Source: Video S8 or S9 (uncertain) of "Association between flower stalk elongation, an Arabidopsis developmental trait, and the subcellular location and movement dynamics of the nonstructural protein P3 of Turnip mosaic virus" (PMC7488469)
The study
The authors compare P3 from two virus strains, UK 1 and JPN 1, which affect Arabidopsis development differently. They express GFP-tagged P3 in Nicotiana benthamiana leaves by agroinfiltration and follow where it goes by confocal microscopy.

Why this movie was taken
It probably belongs to the tests of whether the actin cytoskeleton matters for P3 particles. In those, leaf discs were put in 1 µM latrunculin B, which disrupts actin filaments, for 10 min, at 1 day (UK 1, S8) or 2 days (JPN 1, S9) after infiltration. An untreated movie of the same proteins cannot be excluded. Green is P3-GFP, which marks the endoplasmic reticulum network and punctate particles. The red signal is not explained for this file; the study recorded chlorophyll autofluorescence, and some discs also expressed the red actin marker dsRFP-Talin. Single panel, scale bar 20 µm; no clock is visible and the frame interval is not stated.

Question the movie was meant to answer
How do the P3-GFP particles behave over time, relative to the green network, under this condition?

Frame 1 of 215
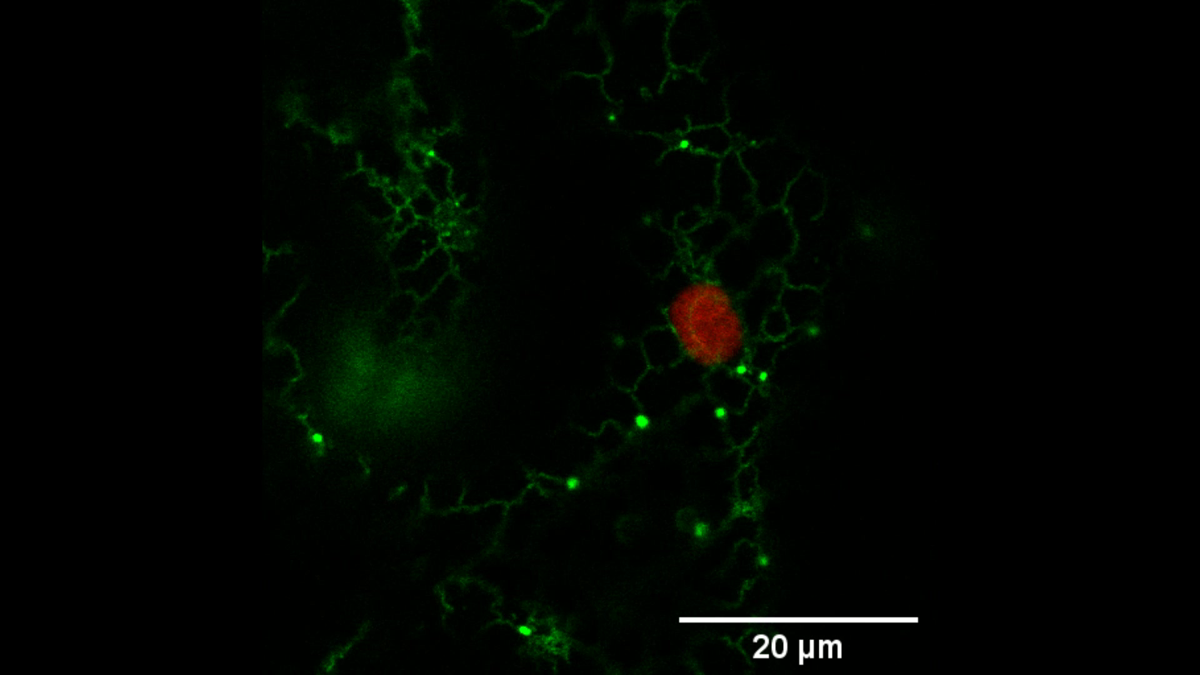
The cortical cytoplasm of *N. benthamiana* leaf cells, probably epidermal, forms a thin layer around a large vacuole, and the endoplasmic reticulum (ER) spreads through it. P3-GFP marks this ER as fine tubules that meet at three-way junctions and enclose open polygons, with a few denser patches that may be small sheets or tightly packed tubules. P3 is also concentrated in bright particles about 0.5 to 1 µm across, most of them on tubules, at junctions or at apparent tubule ends, as expected if they form on or stay attached to the ER. The smooth oval body, about 5 by 7 µm, is most likely a chloroplast seen by chlorophyll autofluorescence; its size fits, and no filaments appear in that channel, as Talin-labelled actin would show. ER tubules run up to its edge.

In plant cells generally, myosin XI motors on actin filaments drive streaming, carry organelles and remodel the ER. Latrunculin B binds actin monomers, so filaments shrink as they turn over. If it was applied here, the test is whether particles still travel and whether they move along the ER or with it. The ER is a continuous-looking but sparse network in places, which does not reveal whether actin is intact; one frame cannot show motion.

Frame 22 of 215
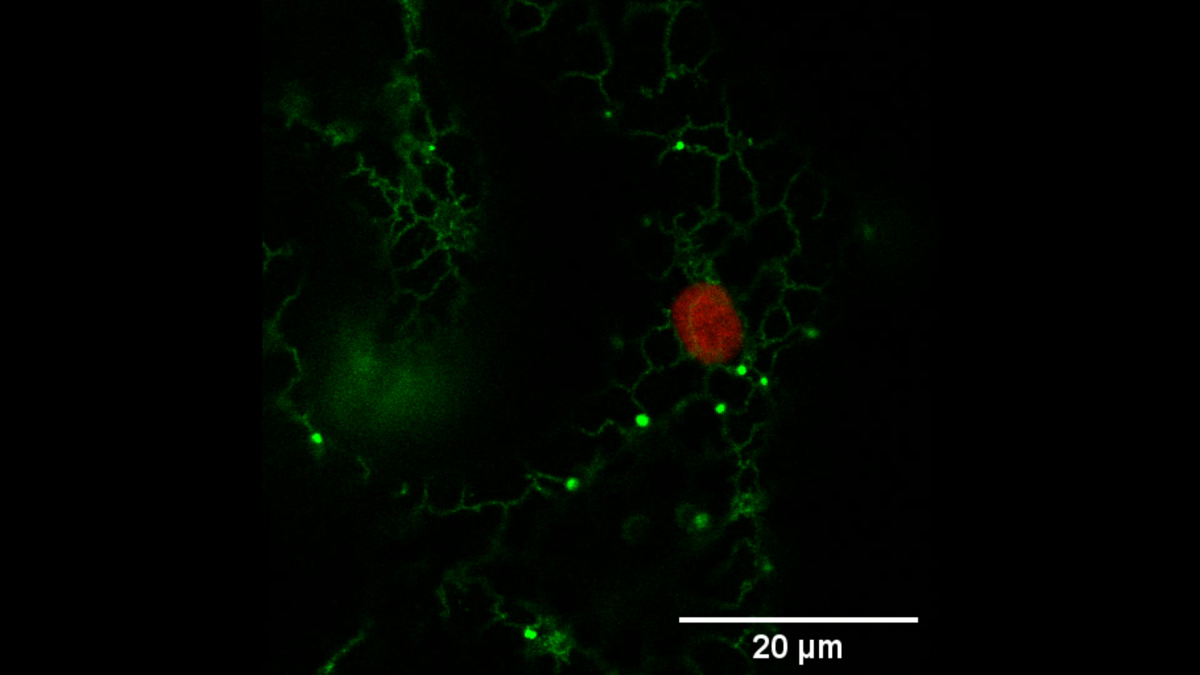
The P3 particles stay in place and jiggle where they are held, with no long-distance travel. The one beside the chloroplast and the two large ones on the peripheral strand hardly move, while others, including its smaller partner, shift by about 0.3 to 0.9 µm in differing directions, so this is not drift of the whole leaf disc. The particle beside a faint ring moves most, largely at the end of the interval, and blurs as it does so, probably shifting in depth too.

The ER makes the larger change. In the network across the vacuole-like gap, a tubule with a free end comes to bridge a gap of about 2 µm to a neighbouring branch early on, closing a new polygon that then holds. It probably grew and fused, although a tubule tilting into focus could look similar. Elsewhere most junctions and polygons persist, and where a particle shifts its tubule still reaches it, which suggests attachment to the ER rather than free diffusion.

In other work, latrunculin B stops organelle movement and leaves a relatively static ER (PMC4033215). The still particles fit that; the new tubule shows that ER remodelling is not abolished. Paused particles in an untreated cell or a short frame interval could look the same.

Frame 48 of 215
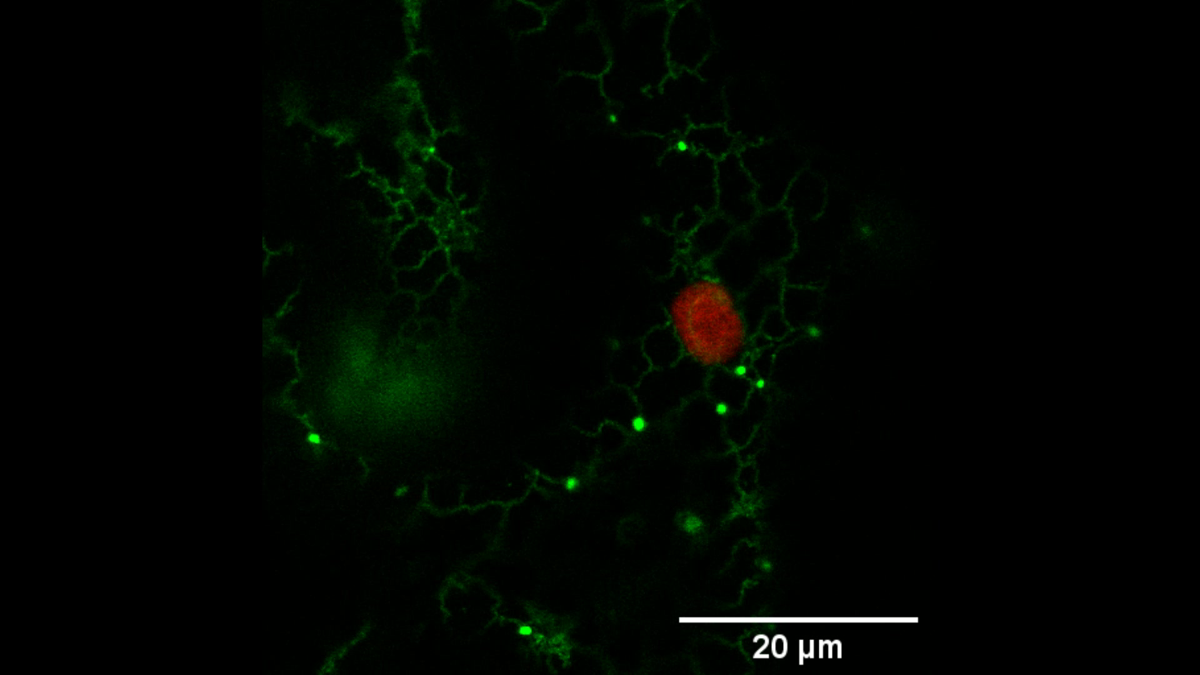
The P3 particles remain confined, and their motion now looks like wobbling on a tether rather than transport. The particle just below the two next to the chloroplast first edges toward the chloroplast, then swings about 0.6 µm away from it, and ends back where it began; the one in the lowest dense ER patch shifts back and forth. The large upper strand particle takes a small step early and stays there. The particle beside the faint ring moves farthest, just under 1 µm, mostly at the end, and now lies blurred over the ring; it has probably also moved in depth.

The ER is more active than its particles: the small polygon beside the chloroplast opens or distorts as its tubules rearrange, and the fork behind the other strand particle changes shape repeatedly while the particle barely moves. Some remodelling therefore continues without carrying P3 far. Thermal bending or residual actin-driven pulling could explain this, so it supports reduced motor transport without proving that actin is lost.

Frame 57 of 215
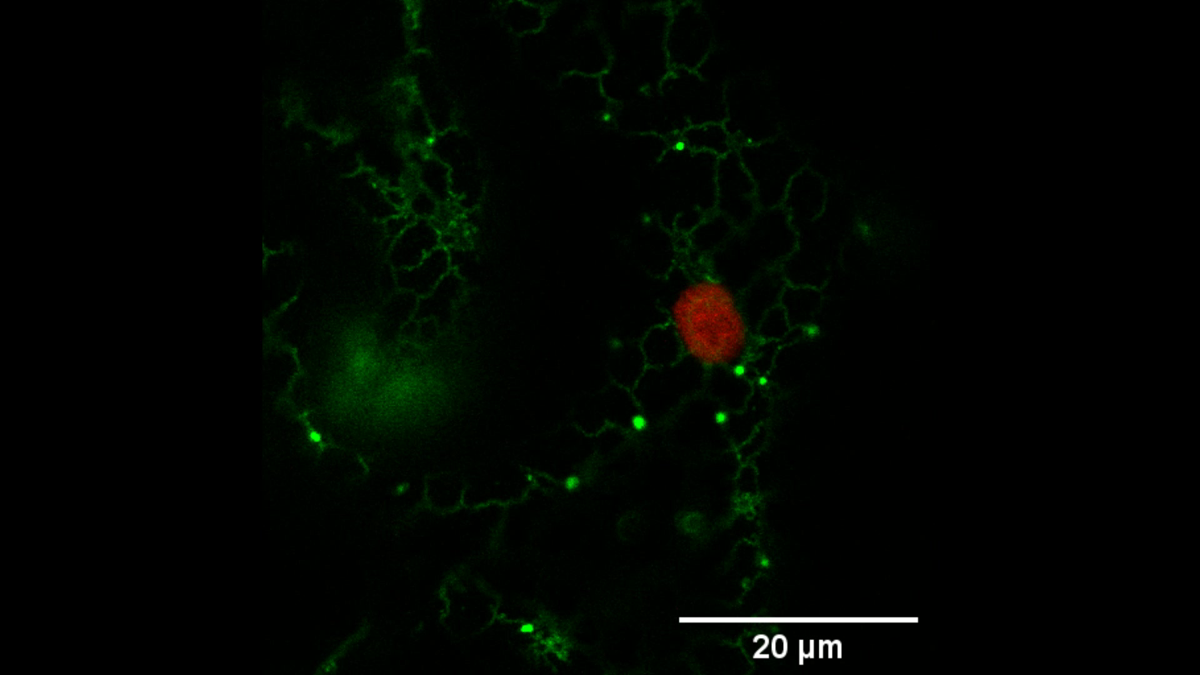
The P3 particles still stay tethered to the ER, and two of them make clear shifts without starting directed runs. The particle just below the chloroplast pair moves about 0.7 µm away from the chloroplast, mostly late in the interval, and its tubules still lead to it. The one in the dense ER across the vacuole-like gap moves a similar distance, mostly early, whereas the one in the lowest dense patch shifts only about 0.2 µm. The two large strand particles barely move, so these are local displacements, probably of particle and tubule together.

The particle over the ring first lies at the ring's edge, then is lost from view, leaving a hollow, roughly 2 µm ring. It has probably left the focal plane; dispersal is less likely. The ring may be P3-labelled membrane around a small organelle, but its identity is unknown.

ER tubules beside the chloroplast keep rearranging, and small P3 spots become clearer on two tubules, possibly by focus change. Weak actin-driven pulling and passive membrane motion both remain possible.

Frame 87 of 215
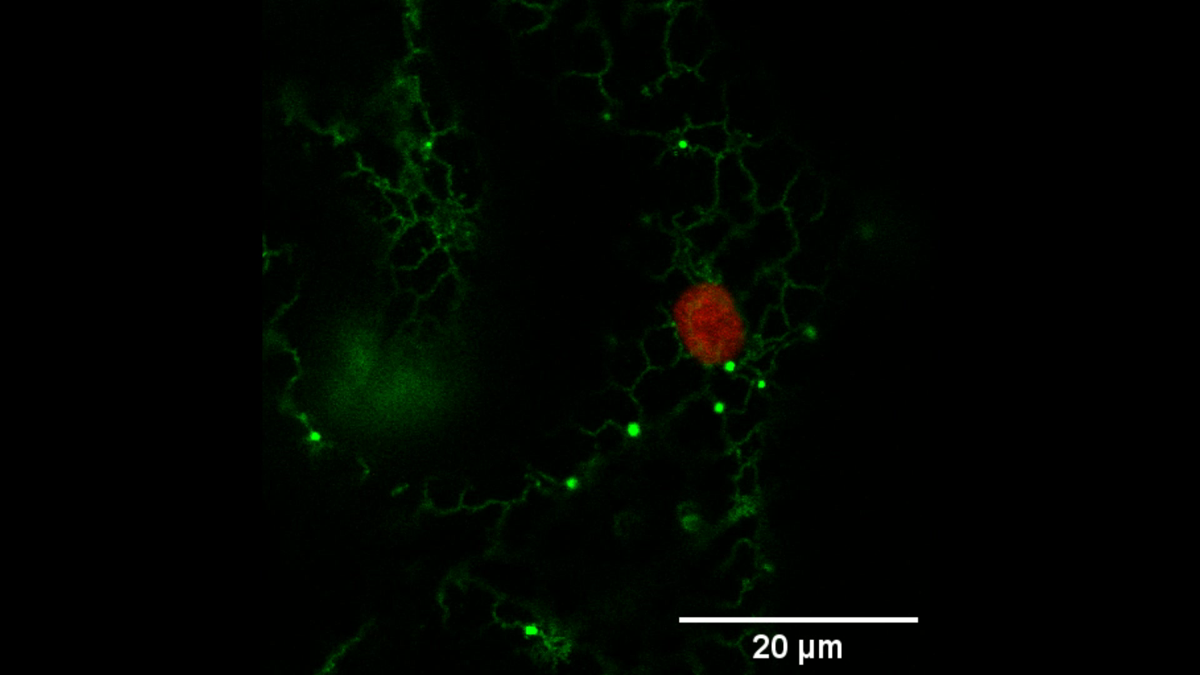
The ER still holds the P3 particles on short tethers, but the large upper strand particle, which had moved only a few tenths of a micrometre, creeps about 0.7 µm away from the chloroplast. It moves gradually and in one direction, with tubules still reaching it, so it is probably being drawn along with its ER rather than running on a motor. Its large neighbour on the strand stays put.

Other particles swing or step. The one below the chloroplast pair swings toward the chloroplast, back and toward it again, undoing most of its earlier displacement. The one across the vacuole-like gap moves about 1 µm along its dense ER and comes back. The pair member nearest the chloroplast, previously quiet, shifts about 0.9 µm along the chloroplast's edge, mostly in a single step at the end. Such reversals and unequal steps fit elastic membrane tethers, although weak or brief actin-driven pulls remain possible.

P3 signal returns at the ring, blurs, then gathers at its lower edge, which supports focal movement over dispersal of the lost particle. ER tubules continue to bend, and one below the dense junction forms a rounder arch, while most of the network persists.

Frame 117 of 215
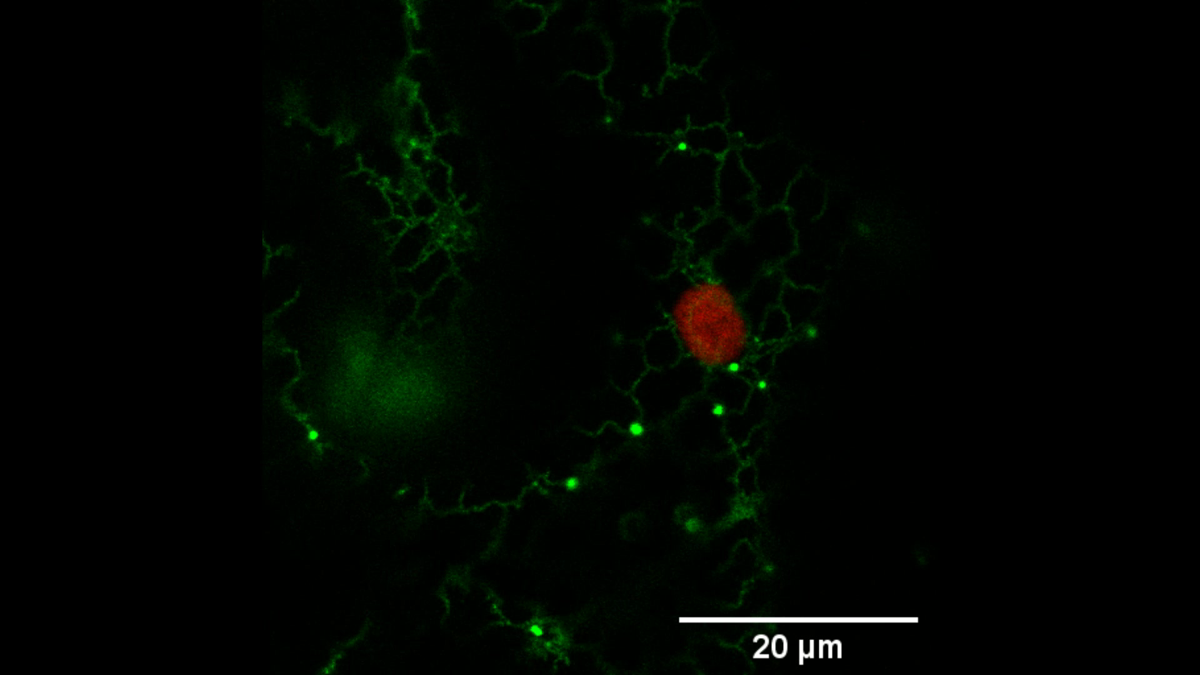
Most P3 particles stay held at fixed ER sites, but one now creeps. The particle in the dense ER across the vacuole-like gap stays visible while it moves about 1.3 µm in one direction over the second half of the interval, in small steps of about 0.3 to 0.6 µm. It passes along a small ER loop while the junction beside it holds, so it shifts along the membrane rather than with the whole patch. A weak pull or a chance slide could do this; it is no fast run.

Elsewhere displacements reverse or stop within about half a micrometre. The pair member nearest the chloroplast slides back and forth along its edge by that much, around the position it reached by its last step. The particle in the lowest dense ER patch moves about 0.4 µm early and then largely stays, while both strand particles are nearly still.

At the ring, P3 briefly sharpens into a compact particle on the lower edge, then blurs, which further supports movement in depth. The ER remodels beside the chloroplast, where several tubules now run nearly parallel from its edge toward a peripheral particle, and the arch below the dense junction bends to a more pointed top. Membrane remodelling still carries little P3, though weak actin-driven pulling remains possible.

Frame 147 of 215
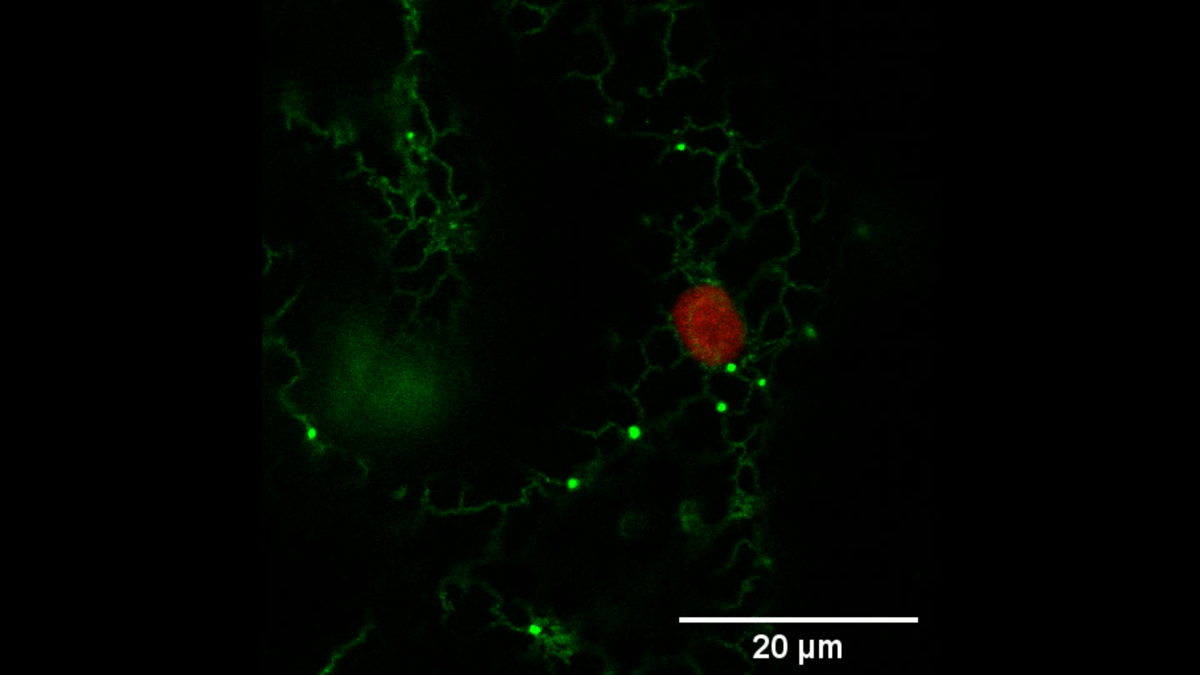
The P3 particles remain anchored to the ER, and their net movement is small: those around the chloroplast, on the strand and in the lowest dense patch all end within about 0.4 µm of where they began. Some still swing on the way, the chloroplast-side and lowest-patch particles by about 0.5 µm or slightly more before returning, which is tethered wobble rather than stillness. The chloroplast also nearly keeps its place, so nothing suggests local streaming, although plant chloroplasts can sit still with actin intact.

Across the vacuole-like gap, the particle that crept along its ER loop does not go on to a run: it wobbles about its new site, then sharpens and shifts about half a micrometre late. A second spot becomes distinct in the dense ER there. At the ring, P3 sharpens, then spreads into a diffuse patch at the end, again probably through movement in depth.

ER tubules keep remodelling: the fork behind the strand particle loops and reopens while the particle holds still. Local membrane motion therefore still does not become particle transport, as expected if actin-driven pulling is weak, but not proof of it.

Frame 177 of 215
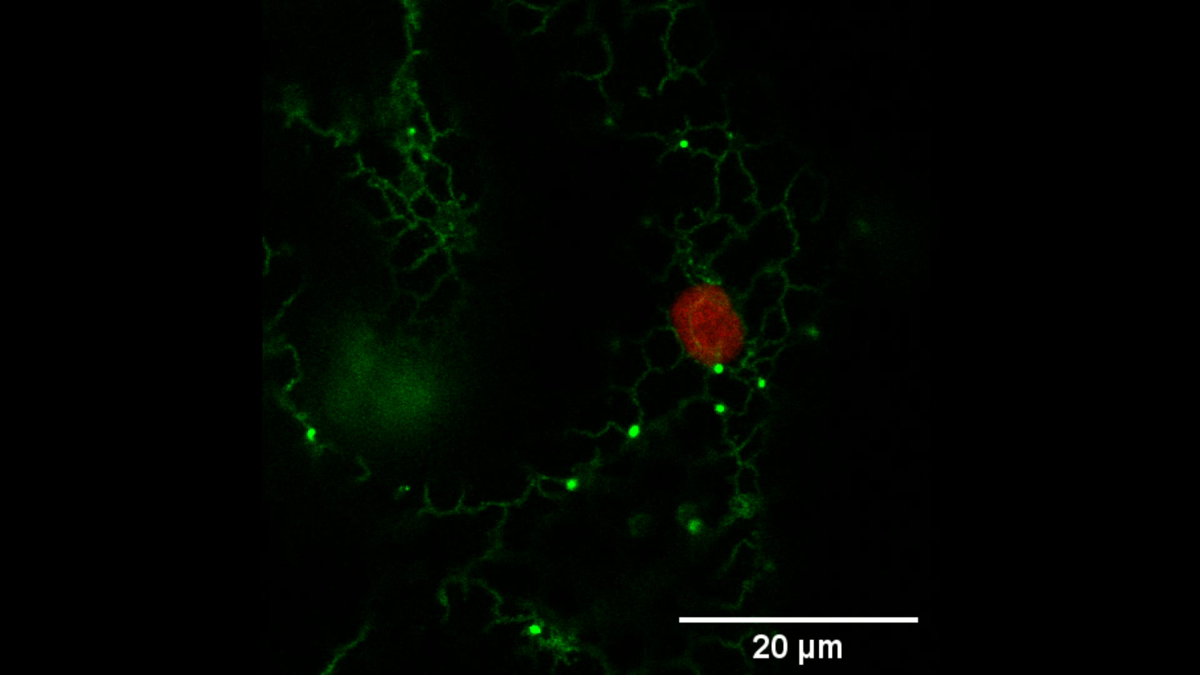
The ER still holds the P3 particles at their sites, but the pair member nearest the chloroplast makes another shift as large as its earlier one. It sits still through the first half, then moves in two steps of about 0.5 and 0.7 µm, the second at the very end, finishing about 1 µm along the chloroplast's edge and away from its partner. Its partner and the particle below stay within a few tenths of a micrometre, and the chloroplast hardly moves, so the movement is local and does not involve the whole patch of cytoplasm. A brief actin-driven tug or a tubule sliding along the chloroplast could cause it; two steps do not show a sustained run.

At the ring, diffuse P3 signal condenses at the lower edge into a compact particle beside a now clearer hollow ring. This recovery favours focal movement over dispersal and suggests, without proving, that the particle stays associated with the ring-shaped membrane. A fainter ring persists nearby.

The lower strand particle holds still while ER tubules behind it close into a small loop, and the parallel tubules between the chloroplast's edge and the peripheral particle thin out. Membrane remodelling thus still leaves most P3 in place.

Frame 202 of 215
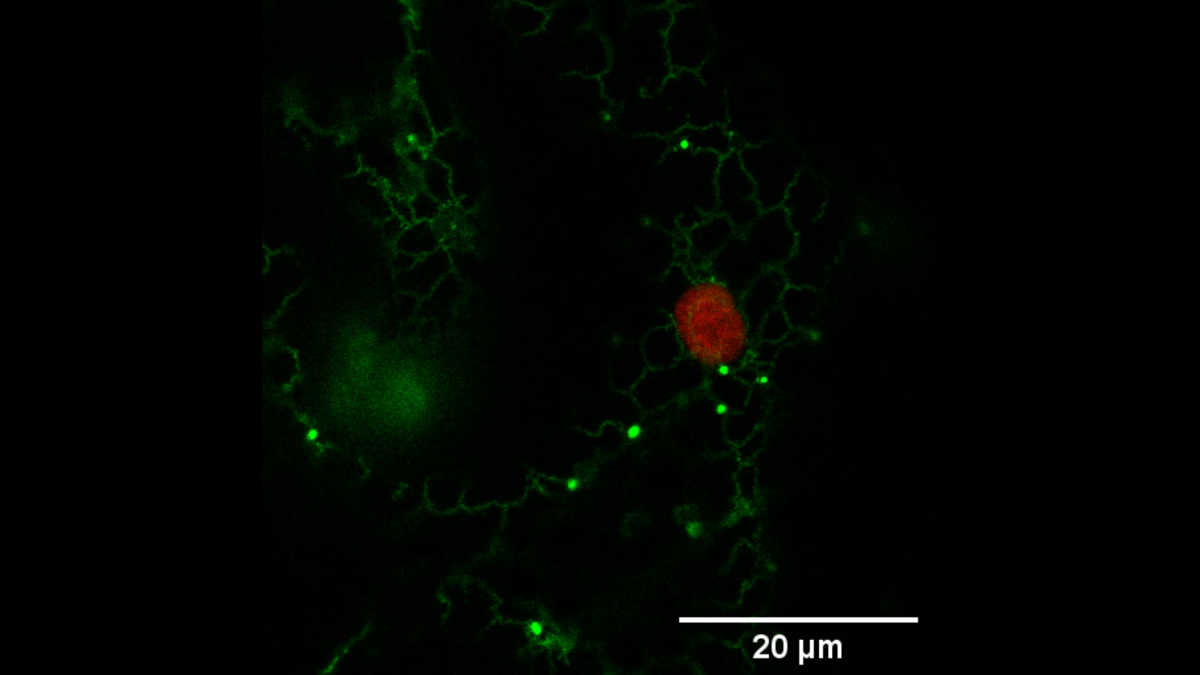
The P3 particles remain anchored to the ER, and the large late jump of the pair member nearest the chloroplast does not become a run. It first holds its new site, then moves about half a micrometre back toward its partner in small steps through the rest of the interval. The first step, about 0.2 µm, coincides with a shift of the chloroplast by the same amount in the same direction, so that part is probably shared motion, with particle, ER and organelle held or nudged together. The chloroplast then stops while the particle goes on by itself. The strand particles and the one below the pair stay put. Elastic recoil or a weak actin-driven tug could each cause the particle's own movement.

At the ring, P3 dims midway and recovers at the same edge while other particles stay sharp, as expected for local movement in depth.

ER tubules next to the chloroplast rearrange, outlining an additional loop by the end, and a polygon across the vacuole-like gap becomes rounder. The network still changes without carrying P3 far, which fits weakened motor transport but does not prove actin loss.

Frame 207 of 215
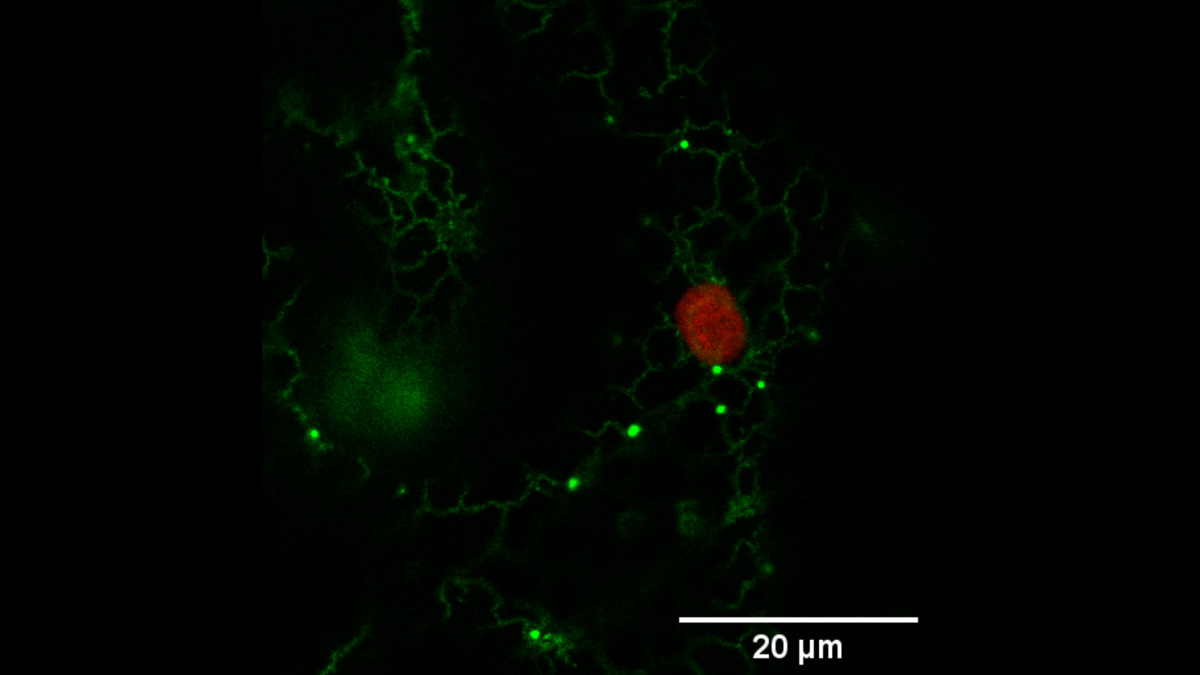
The ER still tethers the P3 particles, and the one nearest the chloroplast swings back again. Between two successive images it moves about 0.5 µm along the chloroplast's edge, away from its partner, undoing its last displacement. The chloroplast holds still, so the particle can move independently of it. The partner moves about half a micrometre away from the chloroplast, as does the particle in the lowest dense ER patch from its previous site, while the strand particles barely move. These small shifts in different directions fit local wobble or brief tugs better than streaming.

ER tubules between the chloroplast-side particles redraw into a rounder polygon, and the loop that had just formed beside the chloroplast is no longer clearly closed, so it was short-lived. At the ring, compact P3 becomes a diffuse patch, probably through movement in depth as before. Weak actin-driven pulling remains possible.

